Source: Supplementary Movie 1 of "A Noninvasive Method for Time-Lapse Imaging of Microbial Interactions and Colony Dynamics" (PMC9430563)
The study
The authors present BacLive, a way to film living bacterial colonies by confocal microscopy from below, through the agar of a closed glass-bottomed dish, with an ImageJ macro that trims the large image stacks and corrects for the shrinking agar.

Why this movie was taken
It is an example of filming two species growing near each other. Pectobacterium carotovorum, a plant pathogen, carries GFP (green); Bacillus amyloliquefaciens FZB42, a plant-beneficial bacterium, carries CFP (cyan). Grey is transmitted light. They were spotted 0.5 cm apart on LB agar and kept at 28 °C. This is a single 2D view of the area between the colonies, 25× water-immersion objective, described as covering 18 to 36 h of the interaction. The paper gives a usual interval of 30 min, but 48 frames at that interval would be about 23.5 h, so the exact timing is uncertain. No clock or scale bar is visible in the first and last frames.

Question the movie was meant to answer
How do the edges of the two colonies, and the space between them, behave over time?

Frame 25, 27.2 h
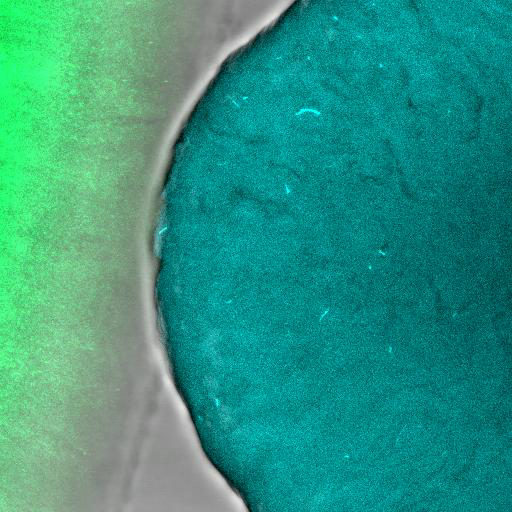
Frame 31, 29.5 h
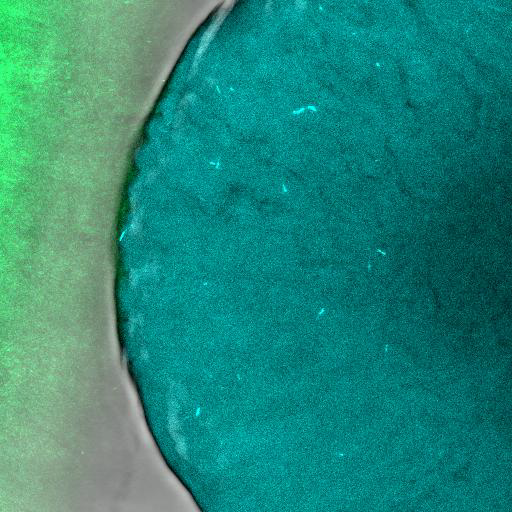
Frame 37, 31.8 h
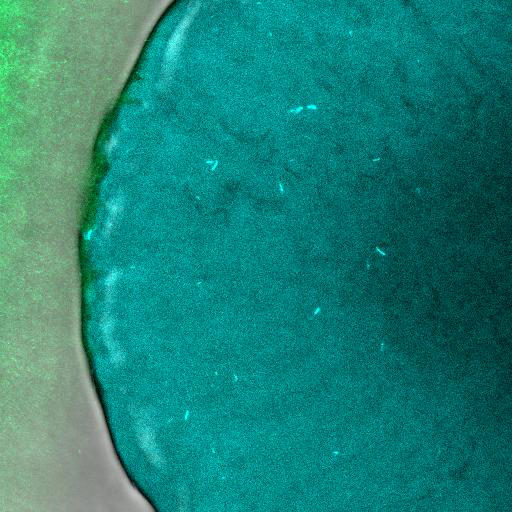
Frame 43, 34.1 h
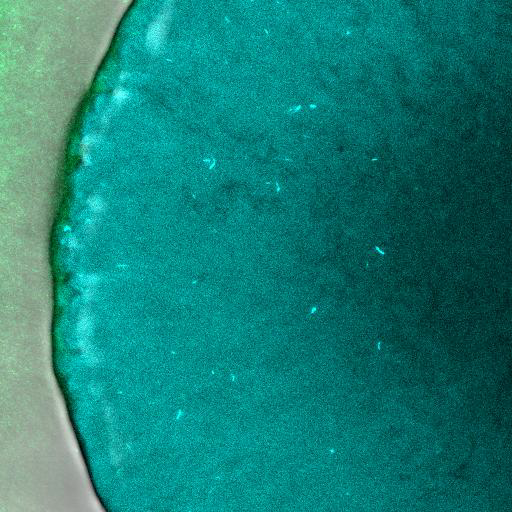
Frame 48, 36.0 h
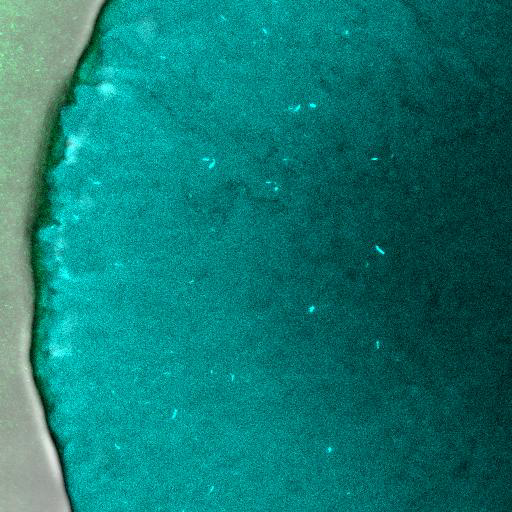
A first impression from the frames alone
The advancing Bacillus front carries a GFP-positive layer of neighbour cells with it. Seen: a GFP strip appears inside the lobe's dark steep margin at about frames 28-29. It moves with the front, widens, becomes brighter than the P. carotovorum sheet just ahead, and fills pockets between short CFP lobes. Immobile landmarks in P. carotovorum do not move ahead of the front, so the whole colony is not being pushed. Inference: the lobe scrapes up or heaps a loosely held layer, like a snowplough, which would be a mechanical way of taking ground. Growth at the border, raised GFP expression or overlap in depth could also contribute. The companion 3D rendering mentioned in the summary favours a ridge.

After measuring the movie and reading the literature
Neighbour's cells bank up at advancing Bacillus edge
In one filmed pair of colonies, a narrow bright band of the neighbour's green cells forms where the Bacillus edge touches them and moves along with that edge, but the film cannot tell whether those cells are pushed there, grow there or gather there.

What cannot be tested comes first: no cell can be followed from the Pectobacterium layer into the band, and signal cannot be summed over depth. The cause of the band is therefore open, and everything here comes from one specimen.

The band itself is real. Where FZB42 touches the neighbour, green signal appears in the dark margin at about frames 26-28. By the criterion of a margin peak above the layer ahead, it is present in 0 of 48 border blocks at frame 28, 7 at frame 32, 34 at frame 40 and 37 at frame 44. Before contact, and in low-contact rows, the same dark margin carries almost no GFP. The band reaches 1.7 times the brightness of the layer ahead, which is flat meanwhile. Located from GFP alone, it moves with the front in 23 of 23 blocks, always a little slower. It lies in front of the CFP cells rather than inside the lobe.

The layer ahead hardly moves. Texture within 4-26 px of the edge shifts by at most 2 px while the edge moves 9-15, no differently from texture further away. Nothing is visibly compressed, so any snowplough would have to lift cells only at the contact line. The plane behind the edge is nearly free of GFP. The 3D surface shows a ridge on the Bacillus face.

Against heaping: the band gains only about a quarter of the signal swept in this plane and fades after frame 40, and the intensity rendering and projected view show no obvious bright ridge. Lifting out of plane or death could account for the loss, but so could a band fed by growth, by cells gathering in the wet wedge at the colony foot, or by a sloping overlap. The Bacillus edge slows after contact, but just as much in low-contact rows, so no contact-specific resistance is shown.

The paper already reports and draws the essential structure: edges that thicken into a 'wall-like structure' at contact. It does not describe the band's travel over a still layer. It reports Pectobacterium retreat, and the free green edge does recede ahead of contact. Piling up of one species by another is known, most nearly P. aeruginosa pushing Klebsiella into a toroid; Cupriavidus carrying Sphingobium is a second case. What remains is one example in a new pair, with the mechanism undecided. Photoconverting a patch of the layer, or summing GFP in the original stacks, would decide it.

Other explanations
1. Local growth or thickening at contact (the paper's wording, 'grow in a wall-like structure'): about 25%. For: both edges said to thicken; no compression of the sheet. Against: P. carotovorum is arrested and described as dying, and its GFP fades. Not excluded.

2. Gathering of cells in the wet wedge at the colony foot, by capillarity or motility: about 15%. It would co-move without pushing and fits a still sheet. Untested.

3. Depth overlap at a sloping interface: about 10%. For: a dark margin of 9-19 px existed before contact, and Fig 2D shows an oblique, overlapping border in another labelled pair. Against: the band outgrows the sheet's brightness and a ridge appears in 3D. Bleed-through or unmasking alone is opposed by GFP-free margins before contact and in low-contact rows.

4. More GFP per cell, or less fading, at the border: about 5%. Would not make a ridge.

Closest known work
Nearest: PMC12239573 (opened, passages): P. aeruginosa pushes K. pneumoniae into a toroid of accumulated cells on agar; rhamnolipid-dependent, little killing, GFP-labelled Klebsiella spot followed. Same: neighbour accumulates at an advancing competitor's edge. Differs: minimal medium, wide clearance zone, pushing demonstrated; here a narrow contact band on LB with death reported and pushing untested.

PMC13293705 (opened, passages): Cupriavidus overgrows Sphingobium and carries its non-motile cells at the front. Differs in pair, in directional growth, and in PCR/stereomicroscope evidence.

PMC5515258 (opened, passages): B. subtilis engulfs and kills B. simplex on contact, by motile cells and toxins; invasion rather than banking.

PMC9430563 (source, opened): same specimen, wall and thickening reported.

PMC6478825: abstract only; same laboratory, matrix protects B. subtilis from P. chlororaphis infiltration.

Left as new: in one specimen of this pair, the band's co-movement over a nearly still sheet.

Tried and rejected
Withdrawn from my first version: (a) that the edge keeps its pre-contact speed to frame 40; the CFP edge slows, though equally in low-contact rows; (b) that the reported retreat is mainly overrunning; the free green edge recedes ahead of contact.

Rejected: dark-margin artefact as sole cause; brighter sheet ahead (f30-40); bulk pushing of the sheet. Stillness is limited by moderate texture correlations (0.26-0.72; 0.41-0.71) and streaks that may be agar features; an artificial 3 px shift was recovered as 2.5 px, and agar alone gave no GFP correlation (-0.04). The a check front finder locked onto dark P. carotovorum in early frames, so only its differences after f28-31 are used.

